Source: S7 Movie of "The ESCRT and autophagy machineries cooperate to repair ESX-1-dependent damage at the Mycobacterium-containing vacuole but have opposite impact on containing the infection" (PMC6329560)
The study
The authors use the social amoeba Dictyostelium discoideum, infected with Mycobacterium marinum or treated with membrane-damaging chemicals, to study how ESCRT proteins and the autophagy machinery respond to damaged membranes.

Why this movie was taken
It belongs to the chemical-damage experiments; no bacteria are described for it. Live cells express GFP-Vps32, a tagged ESCRT-III protein (green). They were incubated with Annexin V Alexa Fluor 594 (red) in the presence of calcium, then treated with digitonin, a detergent that inserts first into the sterol-rich plasma membrane. Annexin V in the medium binds phosphatidylserine exposed on the outer face of the membrane. Large panel: merge of both colours. Small grey panels below: GFP-Vps32 (left) and Annexin V (right). White arrowheads were added by the authors to mark sites of membrane disruption. Spinning-disc confocal microscopy. The printed clock runs from 00:00 to 12:00, most likely minutes:seconds. Scale bar 10 µm.

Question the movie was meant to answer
During digitonin treatment, where do the GFP-Vps32 and Annexin V signals lie relative to each other and to the cell edge, and how do they change over time?

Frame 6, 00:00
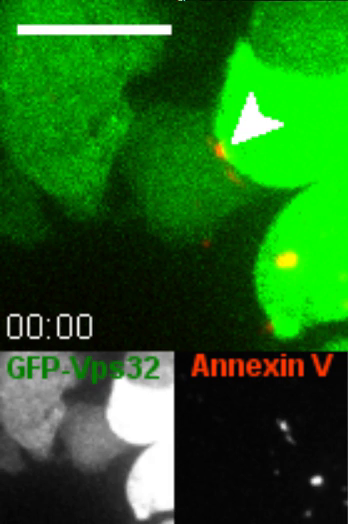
These Dictyostelium amoebae depend on a plasma membrane that keeps calcium out and phosphatidylserine on its inner face. Vps32 is the main polymer-forming subunit of ESCRT-III. In other cells it waits in the cytosol as inactive monomers and assembles at membrane necks or wounds, where its filaments constrict and shed damaged membrane before Vps4 recycles the subunits. Digitonin, which complexes sterols, should perforate the cell surface first, so the experiment asks whether Vps32 gathers where Annexin V reports exposed phosphatidylserine.

At this moment GFP-Vps32 is mostly diffuse in the cytosol of the dimmer cells, with no clear puncta or rim, as expected of a largely unassembled pool. Expression differs greatly between cells, and the two brightest are saturated, so any recruitment inside them would be hidden. Phosphatidylserine is already accessible in places: Annexin V marks a short, broken line where a bright cell abuts a dim neighbour, at the arrowhead. Which of the two membranes is labelled cannot be resolved. A compact Annexin V spot also lies within the outline of the lower bright cell, perhaps on endocytosed membrane or on surface above or below the focal plane. Damage therefore appears local so far, although some labelling may predate digitonin.

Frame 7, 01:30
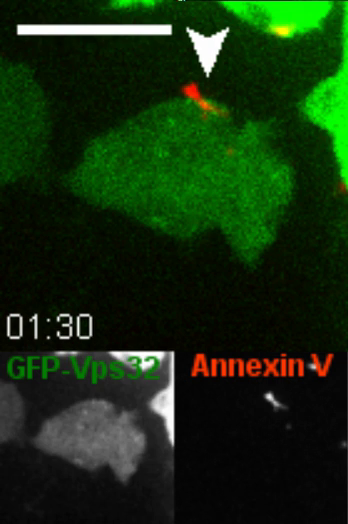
The amoebae are still moving and holding their cytosol, so the damage remains local. They have rearranged, and a dim, angular cell now stands clear of its bright neighbours. GFP-Vps32 still fills it, arguing against gross lysis.

Phosphatidylserine exposure on this cell is confined to one spot on its edge. Annexin V labels a compact knob projecting just outside the cytosol, with a tapering strand running back along the margin. The knob has little GFP, so it is probably membrane being pushed out or left outside the cell, although debris stuck to the surface would look similar. If this is the dim cell from the earlier contact, the patch probably stayed with it, but the 90-second gap leaves that unproven.

Vps32 shows no convincing build-up here. The overlap along the strand could simply be underlying cytosol, and the few faint grains elsewhere barely exceed noise. Any ESCRT-III assembly is either too small or too brief to see, or has not begun.

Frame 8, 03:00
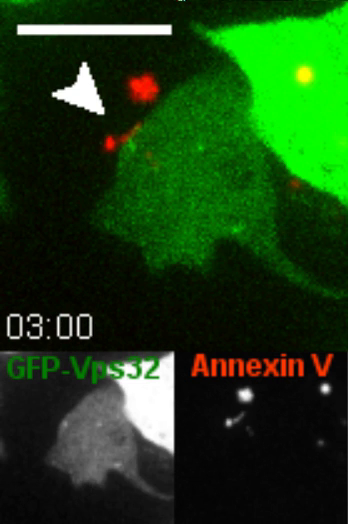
The dim amoeba may be beginning to assemble ESCRT-III at its wounded edge. GFP-Vps32 now forms a streak about 0.7 µm long just inside the margin, where the Annexin V-labelled strand meets the cell, while the knob at the strand's outer end still lacks visible GFP. Vps32 on the cytosolic side of the base and exposed phosphatidylserine outside is the layout expected if filaments gather at a neck and push damaged membrane outward. One frame cannot show constriction or cutting, and the knob still appears tethered.

The case rests on where the streak is rather than how bright it is. At about 1.6 to 1.7 times the cytosol it is no brighter than two other Vps32 spots, one deep inside this cell and one near its opposite edge, that have no matching Annexin V. Those could be endosomal ESCRT-III or damage that Annexin V does not reach. A larger Annexin V-positive cluster now sits just outside the cell, without visible GFP. It may be shed membrane or drifting debris, since its origin was not caught.

The cell keeps its cytosolic GFP and changes shape, trailing a long tail, so the damage remains survivable so far.

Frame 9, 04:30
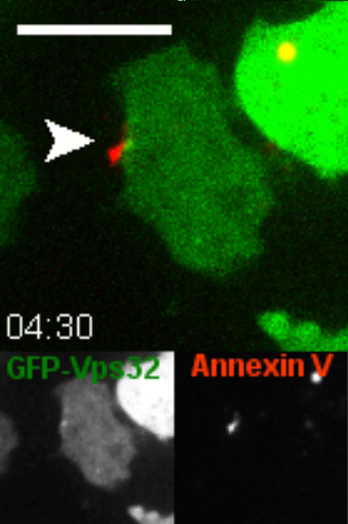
The amoeba is concentrating ESCRT-III at the wound rather than scattering it. GFP-Vps32 again forms a small focus, about 0.8 µm across, just inside the margin at the inner end of the Annexin V-labelled membrane, although the cell has reshaped and its long tail is no longer visible. The focus has risen to nearly twice the cytosolic level, with about double the excess signal of the 03:00 streak, and is now the brightest Vps32 structure in the cell. Recurrence and growth at the same damage site strengthen the case for local assembly, though turnover of its subunits in between would go unseen.

The knob and strand have become a wedge about 2 µm long against the cell edge. Exposed phosphatidylserine lies mainly outside, and the two signals overlap only where they meet. The strand may have been drawn in or compacted, or simply tilted; the wedge still looks attached, so shedding is not shown.

The other Vps32 spots have mostly faded or left the focal plane, making them weaker candidates for lasting damage sites. The separate Annexin V cluster is also gone, fitting loose material, shed or not. Retained cytosolic GFP argues against gross lysis.

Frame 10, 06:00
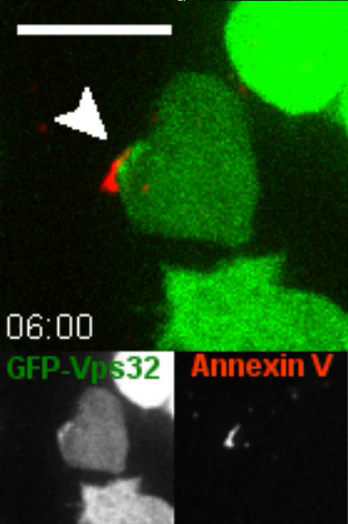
The wounded amoeba has extended its ESCRT-III assembly along the wound: the single GFP-Vps32 focus is now a curved, uneven band about 2.5 µm long, lining the inside of a small bulge directly beneath the Annexin V-labelled membrane. A short fainter arm curves inward behind it. The band is no brighter at its peak than the 04:30 focus, still about 1.9 times the cytosol, so the assembly has lengthened more than it has intensified. More Vps32 subunits have probably joined along the damaged membrane, although a thin fold or a small vacuole under the edge could also shape the signal.

Exposed phosphatidylserine again forms a knob with a strand along the margin, about 3.6 µm long. The strand was nearly as long at 01:30, so the short wedge of 04:30 may have been the same membrane tilted or compacted, and fresh exposure need not be invoked. The two signals lie side by side, Annexin V outside and Vps32 inside, overlapping mainly along the strand. The knob remains attached, so repair by shedding is not shown. A small Annexin V spot within the cell outline lacks matching Vps32 and may be endocytosed or lie on another surface.

The cell is smoother and more compact but keeps its cytosolic GFP, so it is still not lysing.

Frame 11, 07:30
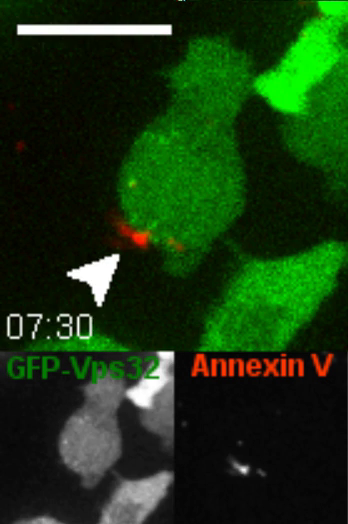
The amoeba has polarised, with its wound opposite the extending end. A spiky, ruffled lobe extends from one end, while the Annexin V-labelled membrane now sits near the other, beside a small blunt protrusion. In laser-wounded Dictyostelium, cells put out a new pseudopod away from the wound and leave the site (PMC6414676), and the wounded patch itself stays still relative to the substrate (PMC10886852). A similar escape could explain this layout, although chance turning or rotation of the cell would too.

The ESCRT-III band of 06:00 is no longer visible. Only small GFP-Vps32 grains, about 1.5 times the cytosol, remain just inside the labelled margin, with others scattered at the far side of the cell body. The filaments may have been taken apart, perhaps by Vps4, or left the focal plane.

Phosphatidylserine exposure persists as a dense knob with a frayed, fainter fringe outside, plus a pair of small spots about 0.7 µm apart at the base of the protrusion. The fringe could be membrane coming loose, but no detachment is seen. The cell's brightest Vps32 grain now lies away from the wound and coincides with an Annexin V spot within the cell outline. If this is the spot that lacked Vps32 at 06:00, ESCRT-III has joined it, perhaps on an endosome carrying damaged membrane. Cytosolic GFP is still retained.

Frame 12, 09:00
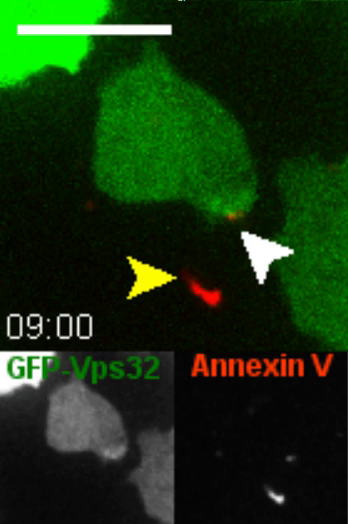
The amoeba has apparently shed its most damaged membrane. The Annexin V-labelled knob and tail that clung to its edge at 07:30 now probably lie free as a comma-shaped fragment 4 to 5.5 µm from the cell. It matches the earlier knob in length, about 2.8 µm, and in total label, and it carries no visible GFP, so it took little cytosol or Vps32 with it. The cut fell between frames, and a thin tether could be out of focus.

Vps32 banding beneath this membrane at 06:00, then separation, fits ESCRT-III-driven scission, but the band had faded before the separation. Laser-wounded Dictyostelium leave their wound membrane on the substrate as they crawl off (PMC7226253, PMC10886852), so tearing loose by movement is at least as plausible, and the order alone cannot decide.

The cell is still responding at a remaining wound. Vps32 has gathered again, though only to about 1.5 times the cytosol, along the edge of a small lobe. A close pair of small Annexin V spots persists there, with nearly the spacing of the pair left near the protrusion at 07:30, so it is probably the same pair, left behind when the larger piece came away. The two signals adjoin and partly overlap there, while the Vps32 grains elsewhere have gone. Retained cytosolic GFP shows the cell survived the loss.

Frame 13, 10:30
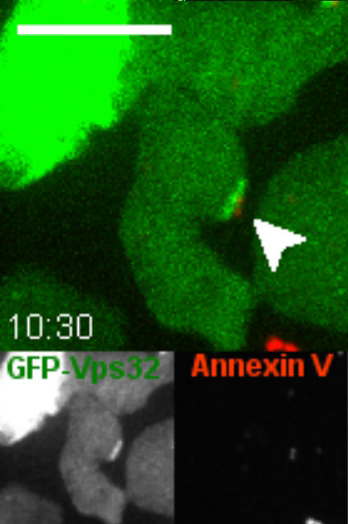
The amoeba is mounting a second, stronger round of ESCRT-III assembly at the wound that stayed with it. The loose Vps32 gathering of 09:00 has tightened into a sharp, continuous band about 2.7 µm long under the edge of one lobe. It reaches about 2.5 times the cytosol, against 1.9 at 06:00, and holds roughly four times the excess signal, so it is more likely assembled Vps32 than cytosol caught in a fold.

Exposed phosphatidylserine is now only a close pair of dim Annexin V spots, about 0.8 µm apart, just outside the middle and lower part of the band. The pair resembles that of 07:30 and 09:00, which supports following this as one wound. The signals lie side by side as at 06:00, but Vps32 covers more of the edge. ESCRT-III may therefore extend past the exposed lipid, or some labelled membrane may already be gone or out of focus. Vps32 amount clearly does not simply follow Annexin V brightness.

A bright, GFP-free Annexin V object now lies roughly 10 µm from this wound, cut off by the edge of the field. It may be the shed fragment, left farther behind as the cell moves on or shifted by the crowding cells. The wounded amoeba has bent into a C, extending a second lobe while keeping its cytosol, so it still moves as it responds.

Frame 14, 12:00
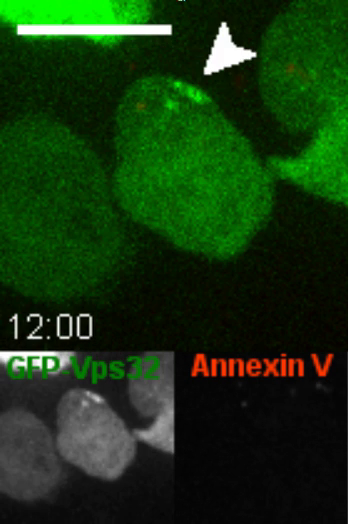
The amoeba still holds ESCRT-III at its edge, although no exposed phosphatidylserine is detectable against it. Assuming this is the same cell after another rearrangement, the continuous GFP-Vps32 band of 10:30 is now a patchy arc a little over 2 µm long under the margin, with a separate focus roughly 1 µm deeper. Together these hold only a little more than half the excess Vps32 of 10:30. The band may be coming apart, or it may be seen at a new angle; the inner focus could be Vps32 on an endosome or an infolded membrane.

The pair of Annexin V spots is no longer seen along the arc. A very faint, diffuse Annexin V blur about 2.5 µm outside the cell might be labelled membrane that was shed or left the focal plane, but its origin is unknown. The patch may instead have been taken in, or this could be a fresh wound with little Annexin V bound. A dim Annexin V spot within the cell outline, about 2.5 µm from the arc, lacks matching Vps32 and could be internalised membrane. Vps32 can therefore persist where Annexin V is not seen, so resealing is not shown.

The cell has become a compact oval but keeps its cytosolic GFP, so it has survived to the end without gross lysis.

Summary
Digitonin perforates the sterol-rich plasma membrane, and wounded Dictyostelium must restrict calcium entry and remove or reseal the damaged patches. ESCRT-III filaments are known to shape and cut membrane from its cytosolic side, so Vps32 can act directly beneath a wound. At 00:00 Annexin V already marked local phosphatidylserine exposure, while GFP-Vps32 was diffuse. By 01:30 a dim amoeba carried an Annexin V-labelled knob without clear Vps32. A weak Vps32 streak appeared at its base at 03:00, strengthened into a focus at 04:30 and lengthened into a curved band at 06:00. The band had dispersed or left focus by 07:30. By 09:00 the labelled membrane probably lay free, 4 to 5.5 µm away, and a little Vps32 had gathered at a remaining pair of Annexin V spots. That assembly became the strongest of the movie at 10:30 and was a weaker, patchy arc at 12:00, without adjacent Annexin V. Steady cytosolic GFP shows that the followed cell, assuming it is the same one throughout, avoided gross lysis. Neither resealing nor scission was directly seen.

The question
The movie answers partly. At wounds, Vps32 lies just inside the cell edge and Annexin V on or outside it; they adjoin with limited overlap, most clearly at 06:00 and again at 09:00 and 10:30. Annexin V comes first (00:00 and 01:30), and Vps32 joins from 03:00. Their amounts do not match: at 10:30 excess Vps32 is about four times that of 06:00, beside far less Annexin V. The signals later separate: the Annexin V-rich fragment lies outside the cell without visible GFP at 09:00, whereas Vps32 remains at the edge without adjacent Annexin V at 12:00. Single planes 90 seconds apart leave cell identity, recruitment timing and detachment uncertain. Saturated cells hide recruitment, and no untreated cells are shown, so dependence on digitonin is untested here. In the study's companion digitonin movie, few Vps32 spots are seen at first and several times more after 8 minutes, although some cells stay diffuse; this supports a treatment effect without showing cells left untreated. Annexin V reports exposed phosphatidylserine, which a rise in calcium alone can also bring to the Dictyostelium surface (PMC8158977), so its label need not mark an open hole.

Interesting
First, the apparently shed fragment lacks visible GFP-Vps32 (09:00) and matches the earlier knob in length and label. Vps32 may stay on the cell side or be recycled before release. Tearing by the crawling cell is at least as plausible: laser-wounded Dictyostelium shed wounds onto the substrate as they move (PMC10886852), and cells lacking Tsg101 or Vps4 still stop dye entry normally (PMC7226253), although that tests resealing rather than shedding. I am moderately sure of detachment, but unsure of its cause. Fast three-dimensional imaging in wild-type and ESCRT- or Vps4-deficient cells, with motility blocked in some, would separate these.

Second, Vps32 built up, faded around 07:30 and built up again from 09:00, the second time more strongly. A recurring pair of Annexin V spots from 07:30 to 10:30 suggests that the second round arose at a site beside the first. Continuing digitonin may trigger separate repair rounds, or the first band may have left focus. Confidence is moderate. Washing out digitonin while imaging Vps32, calcium and a membrane-impermeant dye would test this.

Third, at 07:30 the labelled membrane lay opposite a ruffled lobe. Laser-wounded Dictyostelium extend a new pseudopod away from the wound (PMC6414676), so the wound may set polarity, rather than polarity sorting the damage rearward. Confidence is low, from one cell. Tracking many wounds with a leading-edge marker and fixed substrate landmarks would show whether the wound moves or the cell turns from it.

